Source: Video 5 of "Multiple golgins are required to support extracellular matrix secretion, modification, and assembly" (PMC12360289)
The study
The authors use CRISPR to knock out either of two cis-Golgi golgins, GMAP210 or Golgin-160, in human RPE1 retinal pigment epithelial cells, and examine Golgi organisation and the secretion and modification of matrix proteins.

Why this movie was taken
It is one of a set following the proteoglycan biglycan (BGN) in wild-type and knockout cells by the RUSH assay; this one is a GMAP210 knockout cell (clone 2). BGN carrying a streptavidin-binding peptide and mScarlet-i (magenta, stably expressed) is held in the ER by an unlabelled KDEL-streptavidin hook until biotin is added to free it. Mannosidase II-BFP (green, transient) marks the Golgi. Single panel, single-plane spinning disk confocal, live at 37°C. Clock (top left, mm:ss) is time after biotin, from 15:00 to 54:56; stated interval 500 ms, though only about 480 of 4798 frames in the file are distinct (roughly one per 5 s). Biotin is 400 µM in the caption, 40 µM in the methods. Scale bar 10 µm.

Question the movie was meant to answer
Where is biglycan in a cell lacking GMAP210 as time passes after its release, relative to the Golgi marker, and how does its distribution change?

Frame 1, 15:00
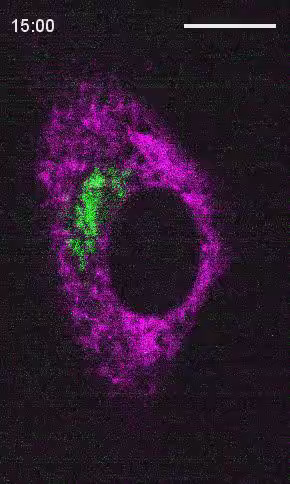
Biglycan is still largely in the ER 15 minutes after biotin. It fills a mottled network through the cytoplasm, is densest in sheets around the nucleus and along its rim, and is absent from the nuclear interior. One punctum on the rim opposite the Golgi already stands out from the ER. The Golgi, marked by mannosidase II, is a ribbon-like cluster hugging one side of the nucleus with a few looser patches at its ends, and almost no biglycan overlaps it.

Normally, biglycan's core protein folds in the ER, leaves at exit sites through COPII-dependent transport, and passes via the intermediate compartment to the cis-Golgi. There and in later cisternae its glycosaminoglycan chains are built before secretion. GMAP210 is a long coiled-coil golgin that captures incoming membranes at the cis face; in HeLa cells its depletion slows, without blocking, both ER-to-intermediate-compartment and intermediate-compartment-to-Golgi transport of another cargo (PMC4406126). Here it is missing, so the test is whether a synchronised wave of cargo can still reach and cross the Golgi.

Biotin should already have displaced biglycan from the hook, so the remaining ER pool probably reflects slow exit or slow delivery. Incomplete release is also possible. In the wild-type cell of the same set, biglycan at 15:00 is also mostly outside the Golgi, but it already forms many bright puncta through the cytoplasm.

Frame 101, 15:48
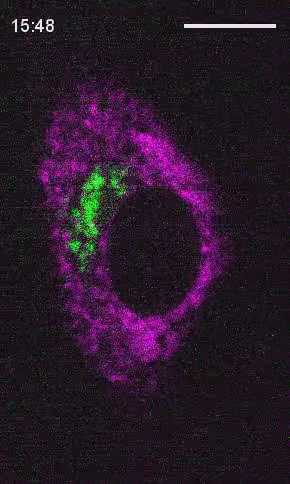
Biglycan stays in the ER over these 48 seconds, with no net shift toward the Golgi. Its signal falls by about a fifth, but equally in the ER and around the Golgi, so nothing is being transferred; bleaching or a small change of focal plane explains this better than exit. The perinuclear sheets and nuclear rim remain the strongest sites, and the mannosidase II ribbon still stands out as a zone with almost no biglycan. Faint mixed signal at the ribbon's edges comes and goes, so it does not show cargo building up there. The ribbon holds its place beside the nucleus, and its looser end patches change shape only slightly, as Golgi membranes do in living cells.

This means that any exit is too slow to show as a net transfer in under a minute. If much cargo had already left for the Golgi but stalled outside it, as might happen if capture at the cis face failed, I would expect bright biglycan puncta or tubules gathering near the ribbon. None do; the one clear punctum stays on the rim opposite the Golgi. The holdup is therefore probably at or before ER exit, although small, dim carriers could be hidden in the mottled ER.

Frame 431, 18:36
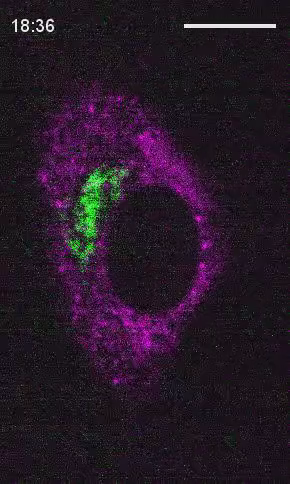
Biglycan is starting to gather into discrete spots, probably at ER exit sites. Three puncta now stand out along the rim opposite the Golgi, with others near the cell edge. The middle rim punctum has held its place since 15:00 and its two neighbours emerge at about 18:20. Staying put for minutes fits cargo collecting at COPII exit sites, or in intermediate compartments beside them, better than carriers in transit. With no exit-site marker, that identity is a guess.

Small patches of biglycan now overlap mannosidase II at the ribbon's upper end, more consistently from about 18:08. This may be the first cargo arriving, so delivery would be possible without GMAP210, but the overlap is weak and most of the ribbon remains poor in biglycan.

The ER's dimming is not evidence of exit. Its signal drops until about 16:40, partly recovers by 17:30 and drops again, and the biglycan around the Golgi rises and falls with it. A reversible change shared by the whole cell is best explained by a shifting focal plane, with bleaching added, and the Golgi's gain is too small to account for the ER's loss.

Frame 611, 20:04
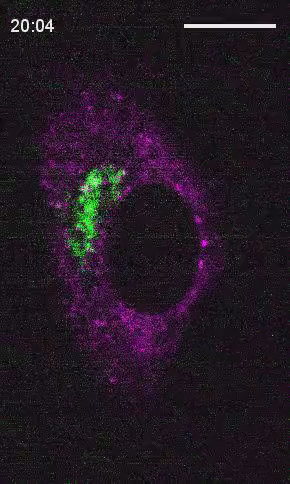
Biglycan now seems to be reaching the Golgi in small amounts, so the weak overlap seen earlier at the ribbon's upper end looks more like real arrival. From about 19:20 a compact biglycan spot persists at the ribbon tip nearest the nucleus, and by 20:04 small patches also lie along the ribbon's upper arm and near its lower end. They remain patchy, as expected if cargo enters at scattered points. Mannosidase II mainly marks medial cisternae, and this resolution cannot separate cargo inside them from cargo in cis membranes or carriers pressed alongside.

The ER network and nuclear-rim sheets keep dimming, while the three rim puncta opposite the Golgi hold their places and the middle one stays bright. A fourth emerges farther along the rim from about 19:36. Retaining signal as the surrounding ER fades fits cargo concentrating at probable exit sites, and uniform bleaching alone would not explain it. No punctum is seen travelling from there to the ribbon.

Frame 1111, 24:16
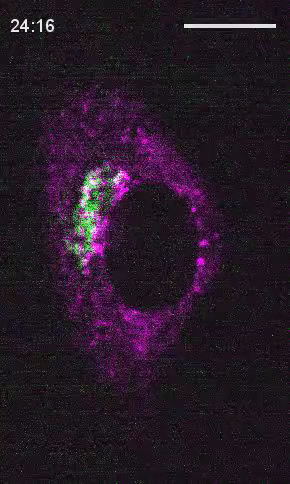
Biglycan is now entering the Golgi region in clear bulk, so delivery can proceed without GMAP210; the signal there doubles between 20:04 and 24:16. One delivery can be followed. At 21:36 an elongated biglycan carrier lies on the nuclear rim near the ribbon's upper tip, travels 2–3 µm along it, and by about 22:00 joins a biglycan patch on the ribbon's nuclear side and is no longer separate. Whether the membranes fused cannot be told at this resolution.

Cargo gathers first at discrete sites on that side: beside the upper tip from about 21:16, and beside the lower end, where a patch is bright by 21:44 and persists. Overlap with mannosidase II spreads down the upper arm from 22:12 and reaches much of the ribbon by 24:16. The marker stays at a steady level, so the growing mixture comes from biglycan.

The nuclear-side patches contain little mannosidase II, so they are probably cis cisternae or intermediate-compartment membranes loading before medial ones. They could also be carriers whose capture or fusion is slow. Because overlap rises alongside them, a complete block is unlikely.

Much biglycan remains in the ER. The rim puncta persist, and the lower one brightens to rival its neighbour, so cargo probably still collects at exit sites while the Golgi fills.

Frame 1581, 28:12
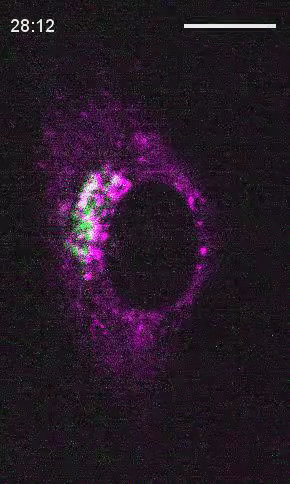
Biglycan keeps moving from the ER into the Golgi region and is now concentrated there well above the remaining ER. While the Golgi region gains about a quarter, the ER holds level until about 26:30 and then falls slightly, an opposite change that bleaching alone cannot produce, so net transfer is under way without GMAP210.

Loading is uneven. The upper arm now overlaps mannosidase II strongly, while parts of the middle stay poor in biglycan. Cargo with little mannosidase II still borders the nuclear side, and a patch at the lower tip becomes distinct from about 26:12. Since this border persists while overlap grows, it probably includes early Golgi membranes being continually refilled, although slowly fusing carriers remain possible.

The lower of the two bright rim puncta loses most of its signal in a single step at about 25:04, within roughly five seconds, while its neighbour stays bright. So abrupt a loss fits a whole membrane leaving the site or the focal plane better than gradual emptying or bleaching; none is seen travelling. Farther up the rim, at about 27:30, two neighbouring puncta draw together into one elongated cluster, so these compartments are mobile and may fuse. No post-Golgi carriers are clear yet.

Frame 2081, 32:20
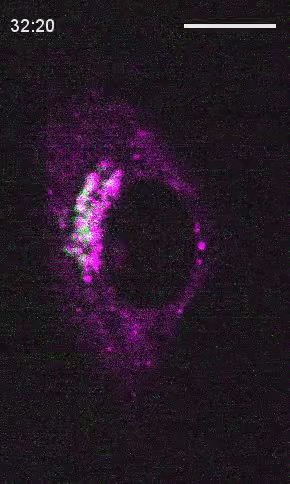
Biglycan now fills the middle of the ribbon, which had lagged behind the upper arm. The zone with mannosidase II but little biglycan shrinks steadily: about an eighth of the marker-rich area is poor in cargo at the start of this stretch and almost none by 31:00. The marker holds steady until then and dims slightly only afterwards, so this reflects cargo arriving. Cargo is therefore probably entering medial cisternae along most of the ribbon, and persistent exclusion from them without GMAP210 looks unlikely.

The separate nuclear-side patches merge into a nearly continuous biglycan-rich band. This keeps a lateral offset from mannosidase II, consistent with early cisternae still loading, although trans membranes or crowded carriers could lie there too.

The ER thins further, so the Golgi is probably still drawing on it. The elongated rim cluster vanishes abruptly at about 28:36, whereas the bright rim punctum and its lower neighbour persist, as stable exit sites would. Not all puncta are fixed: from about 31:40 one moves down the rim, meets a second, and by 32:20 a spot from this pair is approaching the bright punctum. A few small biglycan spots stand out in the cytoplasm below the nucleus by 32:20. They may be peripheral exit sites or the first post-Golgi carriers; none is seen leaving the ribbon.

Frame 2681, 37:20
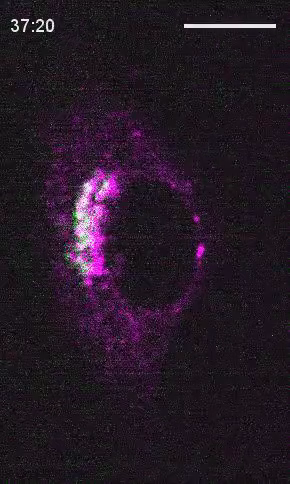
Slightly more than half of the biglycan in this plane is now in the Golgi region, and the system is changing more slowly. The cargo and mannosidase II overlap almost continuously along the outer part of the ribbon by 37:20, with only a thin fringe and a loose lower patch still poor in biglycan. The ER thins by a further fifth or so, which could be continuing exit or bleaching, but the ribbon shows no net loss of cargo. Its brightest parts reach the display's ceiling, so a further small gain or loss there would be hidden. Any export is too small to show as net emptying.

The biglycan-rich band on the nuclear side keeps its offset. Since cargo appeared there first, continued refilling of early cisternae still fits, but so does retention in them, or cargo that has moved on to trans membranes.

The rim spot that was approaching the bright punctum comes to lie against it by 32:28 and the two are soon indistinguishable. The punctum then enlarges and, from about 34:52, elongates along the rim, so neighbouring exit-site or intermediate-compartment membranes are probably joining. The spots below the nucleus change from frame to frame and have mostly gone by 37:20; none can be traced to the ribbon, so they are not evidence of secretion.

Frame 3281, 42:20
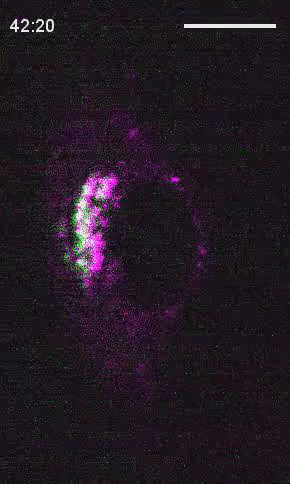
Biglycan dims across the whole cell after about 40:00, and this cannot yet be read as the Golgi emptying. By 42:20 the ER has lost about a third of its signal and the Golgi region about 15 per cent, together and within two minutes. Falling supply and export could contribute, but bleaching or a shift of the imaging plane would also dim both. Mannosidase II stays level, though it has been almost flat for most of the movie, so its brightness may have been evened for display and is a poor check on focus. On the ribbon's nuclear side, the middle of the biglycan-rich band thins and opens into gaps by 41:32 to 42:20. Most cargo still sits in the Golgi.

The bright rim punctum divides. From 38:16 it separates into two, the lower part shifts one to two micrometres along the rim, and by 38:52 both have lost most of their signal in one step, leaving a dim spot. An intermediate compartment splitting and its pieces leaving the site would fit, but neither piece can be followed away. Another punctum brightens farther up the rim by 39:40 and stays, so late cargo probably still gathers at exit sites.

Small biglycan spots move outside the ribbon's lower end at about 40:40 and 41:04. They could be secretory carriers, but none can be traced from the ribbon.

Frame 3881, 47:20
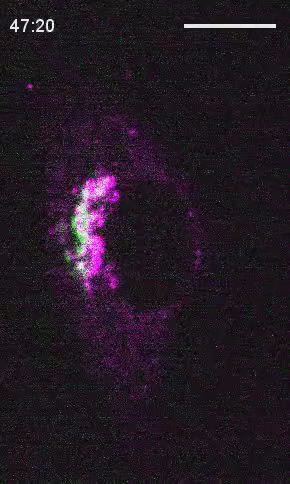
A bright biglycan carrier travels outward through the cell, the clearest sign so far of post-Golgi transport. It stands out at 46:56 in the cytoplasm about 6 µm from the ribbon's upper end and covers another 6 µm or so toward the periphery by 47:20, in uneven steps of up to about 0.5 µm per second. Such speed and direction fit motor-driven transport along microtubules. Only fainter spots lie between it and the ribbon in the preceding seconds, so its budding is not seen. Other small spots, one with a short tail at 46:28, appear outside the ribbon.

Most biglycan is still held in the Golgi. The signal keeps falling until about 44:00, then ER and Golgi brighten together by 46:20, the ER by almost half. Cargo cannot refill both at once, so much of the preceding dimming was a change of focal plane or illumination rather than loss. The nuclear-side band now shows lobes with dark notches between them, still offset from mannosidase II.

A compact biglycan patch with little mannosidase II stands between the ribbon's lower end and the nucleus by 45:40. Faint diffuse signal had been there for minutes, and it sharpens as the cell brightens, so it may have condensed or simply come into focus. The upper rim punctum vanishes in one step at about 42:40, while small lower ones persist.

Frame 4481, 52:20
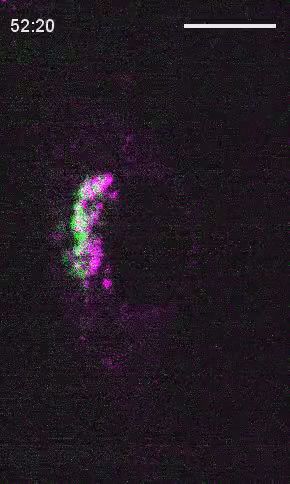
Biglycan carriers keep reaching the cell's outskirts. The bright one stalls near the periphery and then moves on, reaching beyond the visible cell body by about 48:12. Another small spot holds its place near the opposite end of the cell from about 49:40 to 50:16, and one appears far out at 51:32. The fate of each is unseen, so fusion and secretion remain unproven.

The Golgi may now be losing cargo, but its brightness does not settle it. From about 49:20 to 52:20 biglycan falls by about a quarter in the Golgi region, while the ER loses about 40 per cent. Mannosidase II stays level, but it also stayed level through the reversible dimming near 44:00, so it cannot exclude focus. The loss is uneven: from 50:40 the middle lobe thins to wisps and the lower one narrows, while the upper tip holds. The same order was seen in that earlier dimming, and the tip is at the display's ceiling. Export or unrefilled early cisternae would fit, as would bleaching or a focal shift; outward carriers make some export likely.

The ER and rim puncta fade almost to background, although one punctum returns on the upper rim between about 49:30 and 51:30. The compact patch near the nucleus persists, stretches briefly at 51:32 and rounds up again, so it is a lasting membrane compartment rather than a carrier caught in transit.

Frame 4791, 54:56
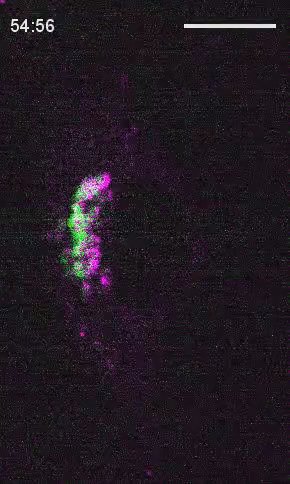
Biglycan's Golgi signal continues to decline slowly, but the movie ends with most visible cargo still in or beside the ribbon. Its upper tip and lower nuclear-side lobe dim gradually, and the middle is left with wisps, while mannosidase II keeps its shape and level. The residual ER falls in about the same proportion, so slow export cannot be told from bleaching or focus by brightness alone. The compact patch by the nucleus persists, so it still looks like a lasting compartment.

Small biglycan spots are more numerous in the cytoplasm below the ribbon at 53:36, and others move about near the upper periphery from 53:00. One pauses there for about half a minute, moves outward almost 3 µm between 54:00 and 54:08, and pauses again; another shifts inward at 53:20. Such stop-and-go movement, in both directions, fits carriers on microtubules. One below the ribbon stays near the same place from 54:04 onward, as a paused carrier or residual exit site might. Neither budding nor fusion is seen.

Without GMAP210, then, biglycan still reaches the Golgi and overlaps mannosidase II. In the wild-type cell of this set the Golgi filled about five minutes sooner, which suggests a delay, but one cell of each cannot establish it, and the glycosaminoglycan chains need biochemistry.

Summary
After biotin frees it from the hook, biglycan should leave the ER at exit sites, cross the Golgi and be secreted. In this GMAP210 knockout cell it completes the first step and at least enters the second. At 15:00 it fills the ER and nuclear rim and is nearly absent from the mannosidase II ribbon. By 18:36–20:04 cargo gathers in puncta along the rim and small patches touch the ribbon; the ER's early dimming brings no Golgi gain and is mostly optical. Bulk arrival is clear by 24:16, first at discrete sites on the nuclear side, and one carrier is seen joining the ribbon's upper tip at about 22:00. By 32:20 cargo overlaps most of the ribbon and the Golgi region holds about half of the biglycan in the plane, and by 37:20 slightly more. ER and Golgi dim together from 40:00 and partly recover by 46:20, so that dimming was largely not transport. From 46:56 a bright carrier crosses the cytoplasm to the cell's edge, and later spots also move near the periphery. The Golgi signal falls again from about 49:20, but so does the ER, so export, bleaching and focus cannot be separated. At 54:56 most remaining cargo is still in or beside the ribbon, which stays compact throughout.

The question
This cell answers where biglycan is, but only partly what happens after it reaches the Golgi. Biglycan is in the ER at 15:00, in the ER with rim puncta and traces at the ribbon at 20:04, about half in the Golgi region at 32:20, mainly there at 42:20, and reduced but still there at 54:56. The Golgi's large gain while the ER holds level or falls shows net transfer, so GMAP210 is not essential for delivery. In the wild-type cell filmed the same way, the Golgi reaches half of its peak biglycan at about 19 minutes and 90 per cent by about 22, against about 24 and 30 here. This agrees with slower ER-to-Golgi transport after GMAP210 depletion in HeLa cells (PMC4406126), but one cell of each, with bright Golgi pixels at the display ceiling, is not proof. The wild-type Golgi also keeps its cargo to the end of its movie at 45 minutes. Overlap with mannosidase II suggests entry into medial cisternae, though resolution limits this. Outward carriers suggest export, but secretion is not shown, and glycosaminoglycan addition is not reported.

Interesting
1. Several rim puncta opposite the Golgi stay near one place for many minutes, then lose their signal in single steps of about five seconds (25:04, 38:52, 42:40). Others join or split. They may be intermediate compartments beside exit sites that depart whole. The steps are clear; identity and destination are guesses, since leaving the focal plane would look the same. Volumetric imaging with Sec31A and ERGIC-53 would test it.

2. Biglycan loads on the ribbon's nuclear side and stays offset from mannosidase II to the end, by about 0.4 µm on average against about 0.1 µm in the wild-type cell. A fixed channel misalignment is therefore less likely, though beads should confirm this. Cargo could linger in early membranes without GMAP210, or move on to trans membranes. GM130 and TGN46 co-imaging at super-resolution, with GMAP210 rescue, would separate these.

3. A compact patch with little mannosidase II stands between the ribbon and nucleus from 45:40 and persists. Diffuse signal was there from about 36:00, so it may have condensed or come into focus. It may be a pre-Golgi, detached Golgi or endolysosomal compartment. Correlative electron microscopy, or ERGIC-53, GM130 and LAMP1 staining, could identify it.

